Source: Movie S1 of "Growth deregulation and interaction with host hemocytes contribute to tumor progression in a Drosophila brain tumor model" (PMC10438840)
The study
The authors make a neural stem cell tumor in the Drosophila larval brain by expressing an always-active form of Notch (NΔecd), transplant it into the abdomen of adult flies, and study the tumor cells and the host's blood cells (hemocytes).

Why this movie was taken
It is part of the description of host hemocytes and tumor cells together, filmed live outside the fly. grh-ts>NΔecd tumor cells (magenta, red fluorescent label; the caption does not name the reporter, but RedStinger is used in related experiments) grew for 10 days in an adult host whose hemocytes express GFP (green, hmlΔ>GFP+lacZ; hemocytes not genetically impaired). The tumor was then explanted with the host cells associated with it, and cultured in a dish. Top panel: fluorescence over brightfield, to show cell shape. Bottom panel: the same field, fluorescence only. Confocal time lapse, one frame every 2 min, clock 0 to 268 min. Scale bar 20 µm.

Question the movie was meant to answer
How do host hemocytes and tumor cells behave towards each other over several hours in culture, and where is the tumor label relative to the hemocytes?

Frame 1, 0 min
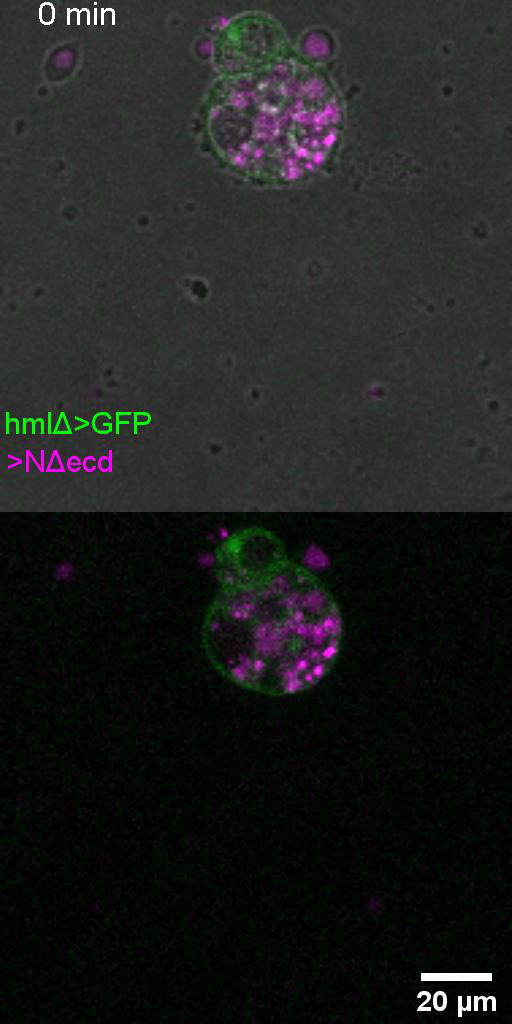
Hemocytes, mostly macrophage-like plasmatocytes, are the fly's circulating phagocytes. In other work they recognise dying or altered cells through receptors such as Draper, engulf them, and digest them in phagosomes that fuse with lysosomes. Here they meet neural stem cell-derived tumor cells that constitutive Notch signalling keeps from differentiating normally. After 10 days together in an adult host, both are cultured to see whether hemocytes capture, hold or destroy tumor cells, or whether tumor cells survive contact.

At the start the interaction is already advanced. A thin GFP-positive rim encloses a body nearly 40 µm across, packed with tumor label in pieces ranging from about a micrometre to several micrometres, separated by dark, vacuole-like spaces. Plasmatocytes are usually about 10 µm wide, so this is probably one hugely engorged hemocyte, although fused hemocytes or several wrapped around a tumor clump could look similar. The mixed fragment sizes suggest cargo at different stages of breakdown; DsRed-type reporters resist degradation, so label need not mean living tumor cells. A smaller GFP-positive cell with a large dark compartment and little tumor label adheres to it. Tumor-labelled bodies touch the pair from outside, and one lies free nearby, possibly still to be engulfed.

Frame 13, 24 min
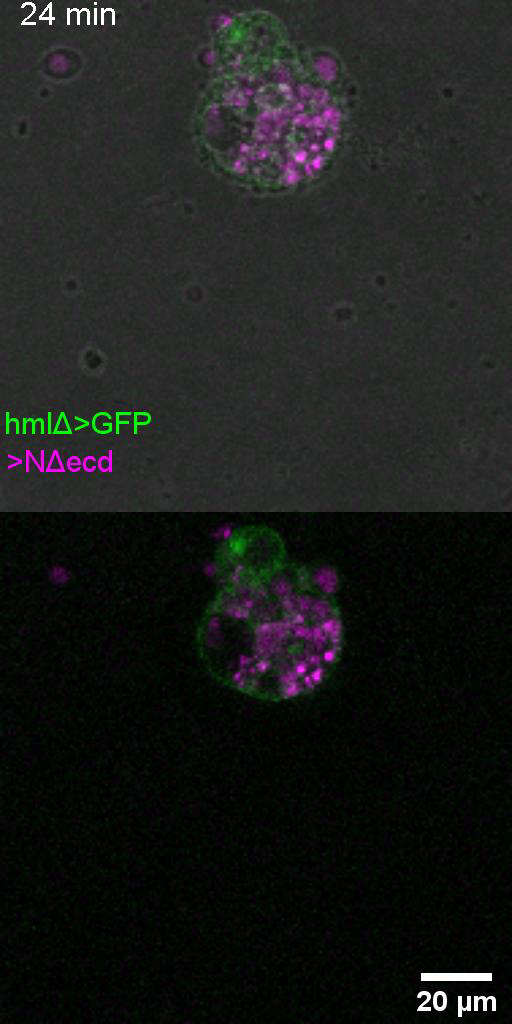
The large hemocyte body holds its cargo and is starting to take in more. Its GFP rim stays continuous, and no tumor-labelled piece visibly leaves it. The pieces inside shift against one another within minutes, while the brightest stay crowded along one side, which fits phagosomes in living cytoplasm better than a fixed clump of tumor cells. The GFP-free compartment on the opposite side is not static: its area grows by about half, from roughly 85 to 125 µm², so a vacuole is probably swelling or moving into the plane.

The clearest change is near the junction with the smaller hemocyte. The attached tumor body, about 6.5 µm across, slides about 6 µm along the surface onto the large cell's shoulder. GFP-positive cytoplasm rises on its inner side from about 14 min, and by 24 min a faint GFP border reaches its outer side. This is probably a phagocytic cup, with membrane reaching around a bound target. The tumor-labelled bodies on the smaller hemocyte gain no such border, so contact alone does not lead to rapid uptake. The free tumor body, about 40 µm away, is not approached.

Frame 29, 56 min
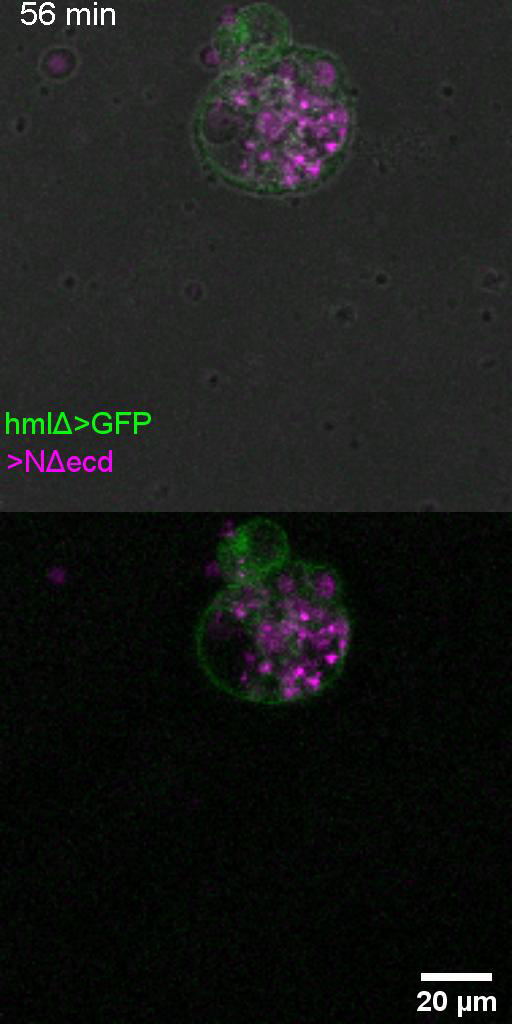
The large hemocyte appears to complete the uptake that was beginning at its shoulder. The faint GFP border on the tumor body's outer side becomes a clear thin rim by about 28 to 32 min and strengthens until about 44 to 48 min, and by 56 min the bulge has merged into the cell's rounded outline. This fits a phagocytic cup, normally driven by actin, closing around a bound target, although a single optical plane cannot prove closure. It is slow: embryonic Drosophila macrophages recruit to and take up corpses in about 5 to 7 min (PMC7612538). The body keeps its size and brightness just beneath the rim, unlike the smaller, brighter pieces deeper inside, which are probably older, more compacted cargo.

The hemocyte also widens, from about 42 to 45 µm, while its main GFP-free compartment grows from about 125 to nearly 190 µm². Vacuole expansion therefore probably contributes as much as the new cargo. In brightfield this compartment holds a rounded, dense body about 10 µm across with only faint tumor label, beside a clearer, enlarging space; it may be an older engulfed cell that has lost most label. The smaller hemocyte still holds its tumor bodies outside, so uptake differs between neighbouring contacts.

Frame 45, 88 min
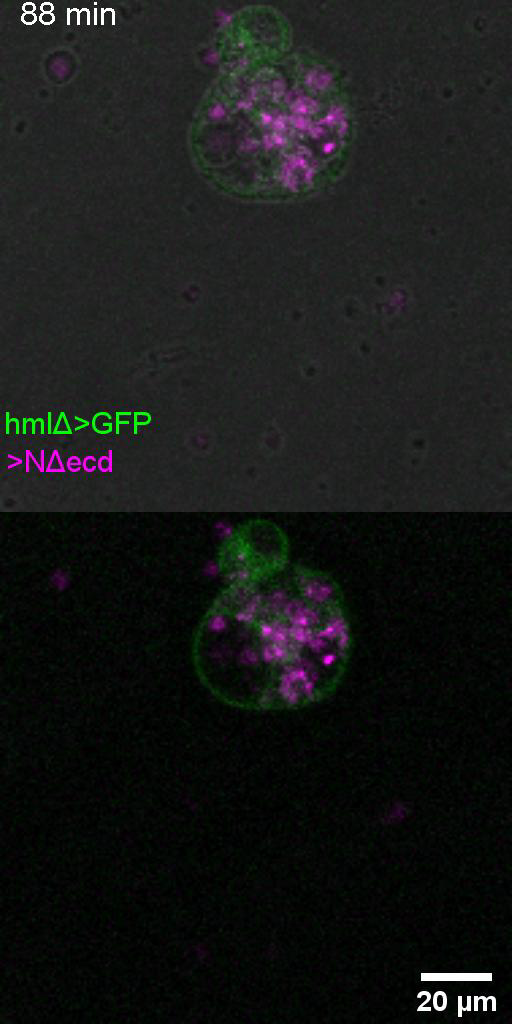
The large hemocyte is reorganising its compartments after the recent uptake, with no further engulfment visible. Its main GFP-free compartment reaches its largest size, about 235 µm² by 72 to 84 min, nearly three times its area at the start. Brightfield shows the dense rounded body still inside, with the clear space beside it doing most of the growing. Fluid entry or fusion with a neighbouring vacuole could cause this, but a deeper vacuole moving into the plane could look similar. A second small dark compartment begins to show on the opposite side, around one bright piece of cargo.

Several tumor-labelled pieces near the lower rim draw together by about 78 min and form one lumpy cluster, roughly 8 µm wide, by 88 min. In phagocytes generally, motors on microtubules gather phagosomes, which can then fuse with one another and with lysosomes; clustering fits this, but fusion is not resolved. The newly enclosed tumor body stays distinct beneath the rim. It looks more mottled at the end but is no dimmer, so this is weak evidence of breakdown. The smaller hemocyte still holds its outside tumor bodies, and tumor-labelled debris passing through the medium is not captured.

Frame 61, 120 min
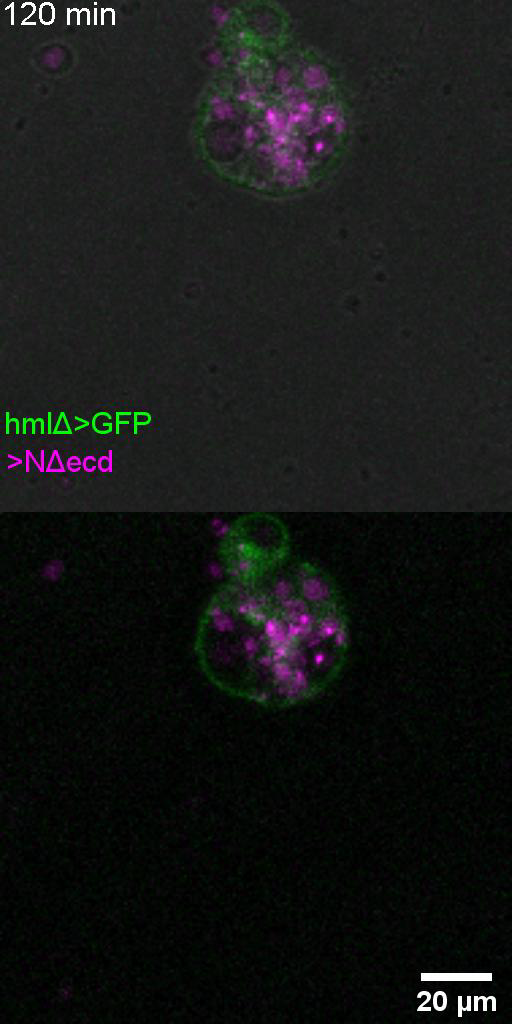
The large hemocyte keeps rearranging its cargo and vacuoles, with no new uptake and no visible expulsion. The main GFP-free compartment shrinks from about 235 to 150 µm² as GFP-positive cytoplasm and a few small vacuoles fill its lower part, leaving mainly the space around the dense rounded body. Vacuole division, fluid loss or a shift of plane could explain this. The lumpy cluster near the lower rim loosens from about 98 min into smaller pieces, which by 120 min join the central cargo in an almost continuous band, so it was not a settled fusion product. Cargo is leaving the opposite edge, where the second dark compartment persists around one bright piece. Transport or displacement by the vacuoles could each move label inward. The lower edge also becomes rounder, consistent with a deformable cortex.

Digestion looks slow. The tumor body engulfed by 56 min remains a distinct sphere of unchanged brightness an hour later and looks smoother again. The compact piece beside the main compartment becomes broader and paler, perhaps by swelling or a focus shift.

The smaller hemocyte contains a few tumor-labelled spots within its GFP-positive cytoplasm, probably earlier cargo, yet its outside bodies stay bound without being engulfed.

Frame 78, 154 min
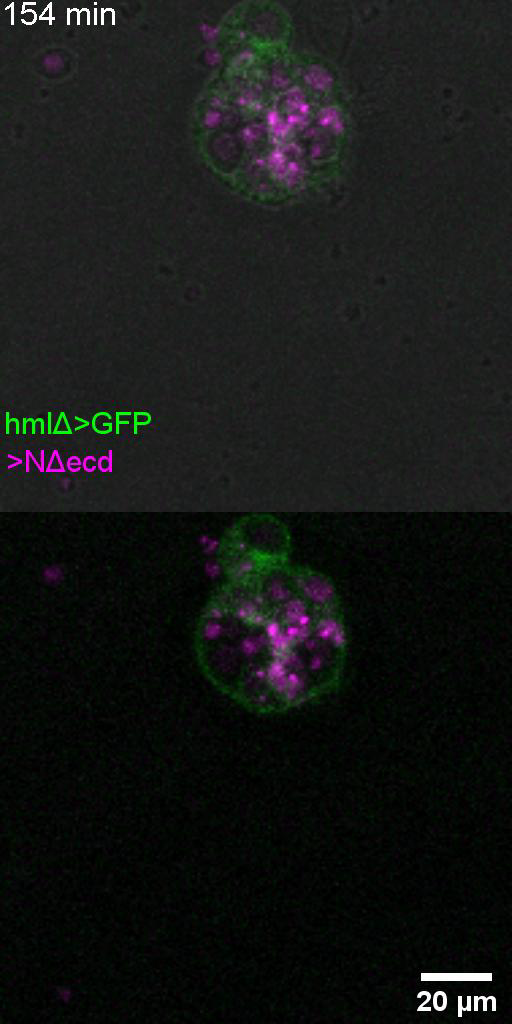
The large hemocyte is now mainly storing and processing cargo, with no visible uptake or release over these 34 minutes. Its small, bright tumor-labelled pieces lie mostly along GFP-positive strands between two large dark compartments, because the one opposite the main compartment enlarges from about 35 to 50 µm². The central band persists to about 142 min, then separates into more distinct clumps by 154 min. This suggests compact phagolysosomes confined to cytoplasm squeezed between vacuoles, which would help explain why they cluster and separate without fusing. The bright piece within the second compartment weakens from about 120 to 150 min but flickers from frame to frame, and its abrupt dimming at 154 min is probably movement out of focus rather than digestion.

The tumor body engulfed by 56 min remains a recognisable sphere, so its label resists clearance for over 90 minutes.

The upper tumor material beside the smaller hemocyte, a loose cluster of two or more pieces from the start, opens into two or three clearly separate pieces from about 126 min. These and the lower body remain outside, supporting the earlier view that contact does not ensure engulfment.

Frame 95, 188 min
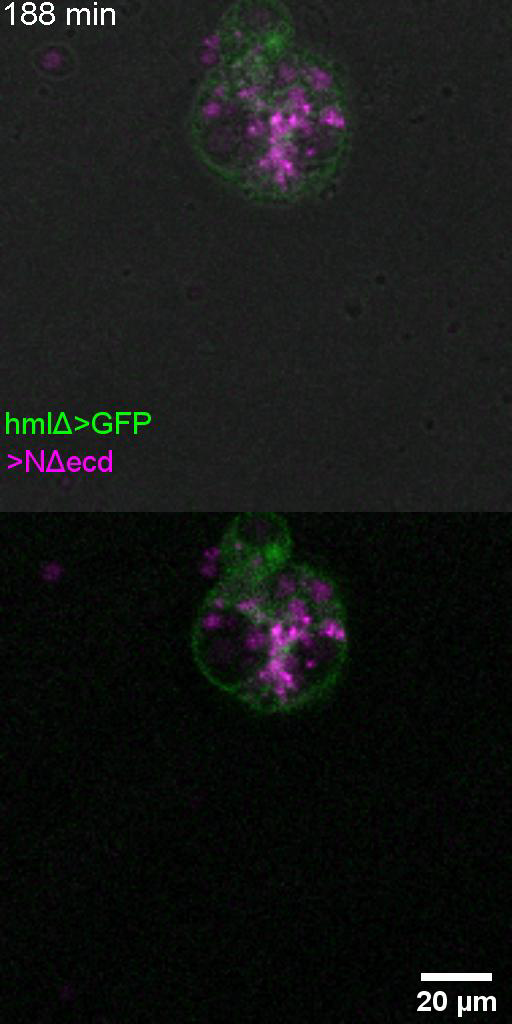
The large hemocyte continues to hold and sort its cargo, with no visible uptake or release. The tumor-labelled clumps that were separate at 154 min rejoin within about 6 to 12 min and remain a nearly continuous, GFP-associated column to 188 min. This supports compact phagolysosomes being crowded into a cytoplasmic strand between large vacuoles, repeatedly touching without clearly fusing. The small piece in the compartment opposite the main dark one brightens again by about 170 min and then weakens, so its fading was movement out of focus rather than digestion. The body engulfed by 56 min is still recognisable beneath the rim over two hours later.

In the smaller hemocyte, the GFP-rich spot that has bordered its vacuole since the start now lies on the side nearest the large cell, and looks more compact by about 166 min. It has travelled roughly 10 µm around the vacuole over the movie so far. It may be the nucleus, which can concentrate free GFP, or thick cytoplasm, carried round as the vacuole shifts or the cell slowly rolls. The tumor pieces outside this cell draw closer together, so their earlier separation looks more like a shifting cluster than a cell breaking up. They remain uneaten.

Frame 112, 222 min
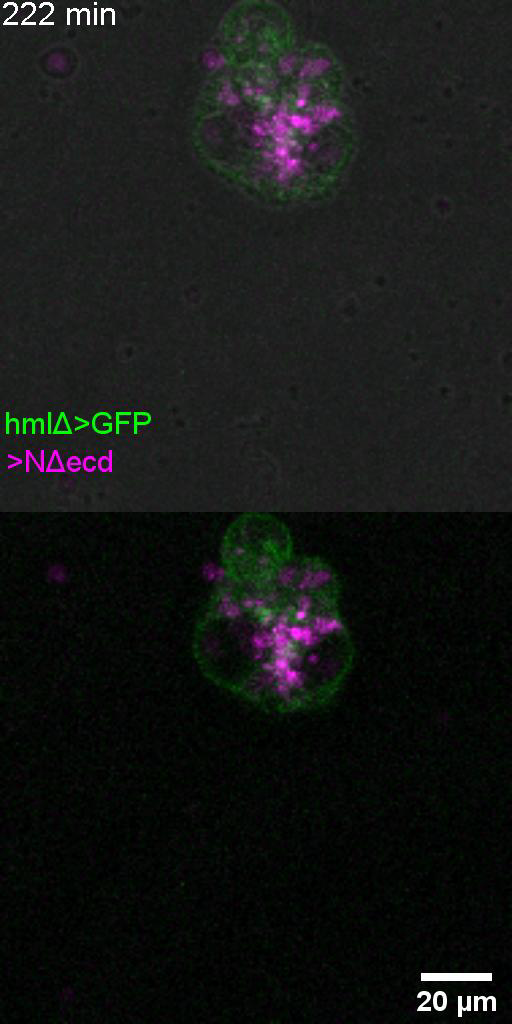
The large hemocyte keeps its cargo but is changing shape, as its surface begins to follow the compartments inside. From about 204 min its lower edge dips between the large dark vacuole and the cargo-filled strand. By 222 min its sides bulge around both main vacuoles, with a shallow furrow setting off the shoulder that holds the engulfed tumor body. The second vacuole enlarges over this interval from about 60 to 85 µm², so swelling against a thin cortex is plausible, as is lower cortical tension. The lobes also keep open the possibility that several hemocytes are fused or tightly packed here. The GFP rim stays continuous, so nothing indicates rupture.

Compact tumor-labelled cargo still fills the central strand, and bright pieces also line up between the shoulder and the vacuole below it. The engulfed body looks elongated by 222 min, perhaps because it overlaps a neighbour, but its brightness holds.

The smaller hemocyte changes most: its large dark vacuole, present throughout until now, fades from view by about 216 min, GFP fills the cell more evenly, and its GFP-rich spot dims. The vacuole may have shrunk or emptied, or the cell may have turned so that the plane misses both. The pieces outside it draw into one body about 5 µm wide near the junction, still not engulfed.

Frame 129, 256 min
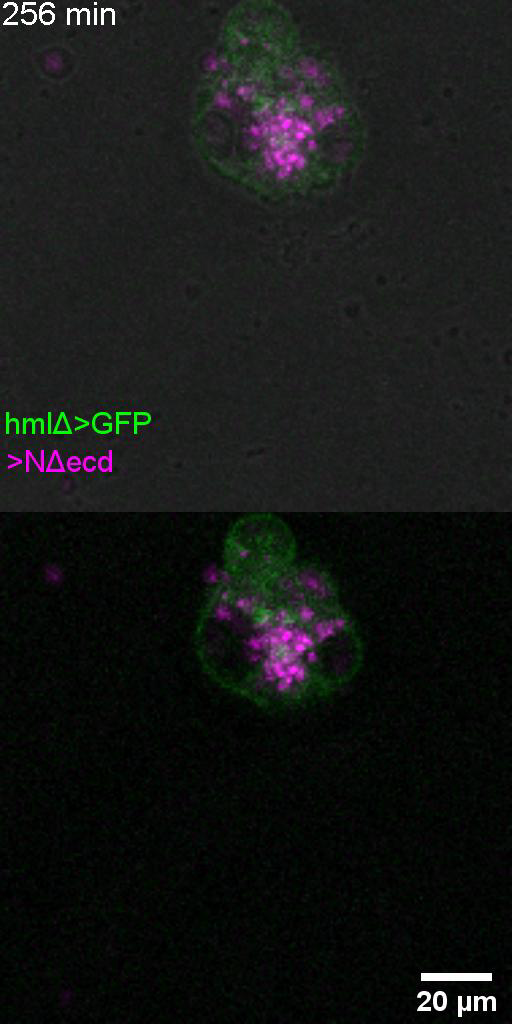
The large hemocyte is still packing and storing its cargo, with no visible release or loss of tumor label. Compact pieces first line the thin GFP-positive partition between the shoulder and the vacuole below it, forming an almost straight bar by 240 min. The bar breaks into separate pieces by 250 min, while the central column broadens into a crowded cluster of distinct granules. This again fits phagolysosomes jostling in narrow cytoplasm without stable fusion, although rotation through the optical plane could contribute.

The two large vacuoles persist and still bulge the sides, and the hemocyte widens from about 47 to 49 µm. Brightfield shows a rounded body inside each, with only faint tumor label, possibly largely digested cells. The lower edge comes to a blunt point by about 240 min, then rounds again by 250 min, a local, reversible deformation without rupture.

The body engulfed by 56 min is a patchy labelled mass in the shoulder about 200 minutes later, so clearance is slow. The tumor body at the junction remains outside, but a small piece beside it, separate from about 222 min, settles into the cleft between the two hemocytes by 250 min. A hemocyte may be taking up this fragment, although GFP around it is not resolved.

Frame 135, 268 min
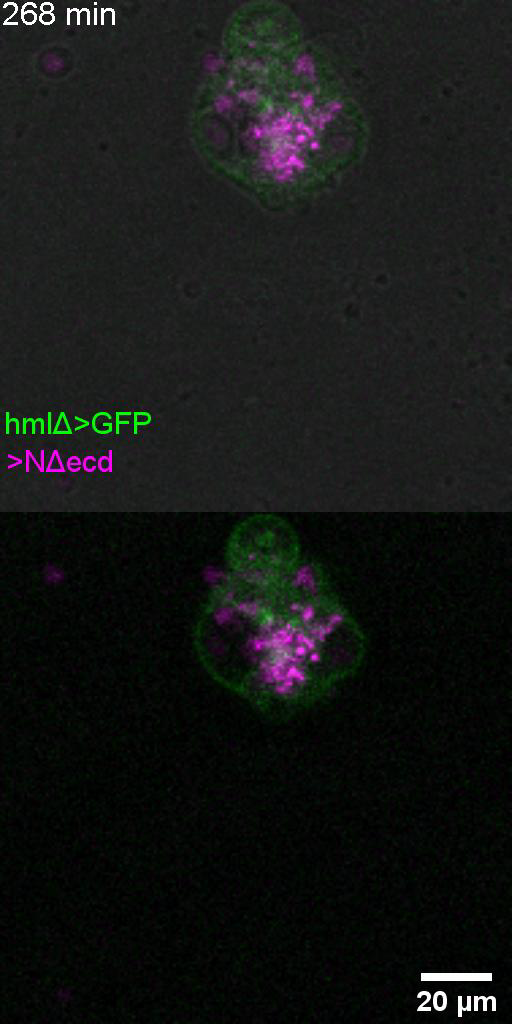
The large hemocyte ends the movie still holding its tumor-derived cargo, with no clear new uptake, release or loss of label. The pieces along the partition near the shoulder draw back into a bar by 258 min and largely stay aligned, so this narrow cytoplasm repeatedly gathers compact cargo. The central granules jostle but remain distinct. The lower edge bulges again into a blunt, weakly GFP-positive lobe, a reversible cortical deformation like the one at 240 min.

In the shoulder, the patchy mass becomes rounder and more compact by about 262 min, then more angular by 268 min. Its brightness is close to that of the body before uptake, so rotation or a focus shift explains this better than digestion. The junction body stays outside, while faint label from the fragment beside it spreads along the cleft between the hemocytes.

Over 268 minutes, the tumor label in the plane stays within about a tenth of its starting total and the hemocytes keep their GFP, so neither clearance nor lysis is visible. Most label lies inside hemocytes, with one probable engulfment of a cell-sized body and some lasting surface contacts. This supports phagocytosis with slow clearance, but does not show whether targets were alive when taken up.

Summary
Hemocytes clear dying or altered cells by binding them, wrapping them in membrane and digesting them in phagosomes that fuse with lysosomes. Here the process is well advanced at 0 min: a GFP-positive rim, about 40 µm across, encloses many tumor-labelled pieces. This is probably one engorged plasmatocyte, though fused or tightly packed hemocytes are possible. One cell-sized tumor body slides onto its shoulder, gains a faint GFP border by 24 min and a clear rim by about 30 min, and lies inside the outline by 56 min, the only probable engulfment of a whole body seen. The hemocyte then mainly stores and rearranges cargo. Its main GFP-free compartment nearly triples in area by about 80 min, then partly closes as a second opens on the opposite side. Compact pieces, crowded along that side at first, move into a central GFP-positive strand between the two. The cell widens to about 49 µm and its cortex becomes lobed from about 204 min, without rupture. Tumor label does not decline, so clearance is slow. The smaller hemocyte holds tumor bodies on its surface, although one fragment may enter the junction late.

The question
The movie answers it partly. Most tumor label lies inside the GFP-positive rim at every time shown, in discrete pieces within cytoplasm; the large vacuoles carry mostly faint label, and a few pieces are bound outside. The 0 to 56 min frames show probable uptake, and the rest show retention without visible release. The free tumor body, about 40 µm away, is never approached. The hemocytes therefore act as phagocytes, but not every contact leads to uptake, and no tumor cell visibly attacks a hemocyte. The same behaviour appears in the paper's co-culture movie, where a naïve hemocyte encloses a tumor-labelled body within about half an hour and still holds it at 357 min. A single optical plane cannot prove that cups close or count the cells involved. Nor does the movie show whether targets were alive, or whether label moved by any route besides engulfment. One cell group in culture may not represent the host.

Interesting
1. Selective, slow uptake. The large hemocyte takes in its shoulder target over about half an hour, while the smaller one keeps bodies bound for over four hours. Embryonic fly macrophages engulf corpses in 5 to 7 min, and overburdened ones struggle with further debris (PMC7612538). Load could explain the slowness, but not why the less loaded neighbour does not eat. Targets may differ in "eat-me" signals. The difference is clear, its cause unknown. Annexin V and viability dyes, with Draper knockdown in hemocytes, would test this.

2. Vacuoles open as cargo moves inward. The share of label in the third of the cell opposite the main vacuole falls from about 0.44 to 0.17. Vacuoles could squeeze phagolysosomes together, or microtubule transport could concentrate them. I am fairly confident of the redistribution, though rotation may contribute. Z-stacks with LysoTracker and a microtubule inhibitor would separate these explanations.

3. Slow clearance with a deforming cortex. Total tumor label in the plane stays within about a tenth of its start. The hemocyte may be overloaded, or the red protein may simply outlast its cell; red fluorescent proteins resist lysosomal proteases better than GFP (PMC9385206). Rounded, faintly labelled bodies inside the large vacuoles may be cells that have already lost most label, so digestion need not be blocked. An acid-sensitive tumor reporter, lysosomal protease sensors and a membrane-labelled mosaic of hemocytes would measure digestion and reveal whether this is one cell, a fusion or a cluster.

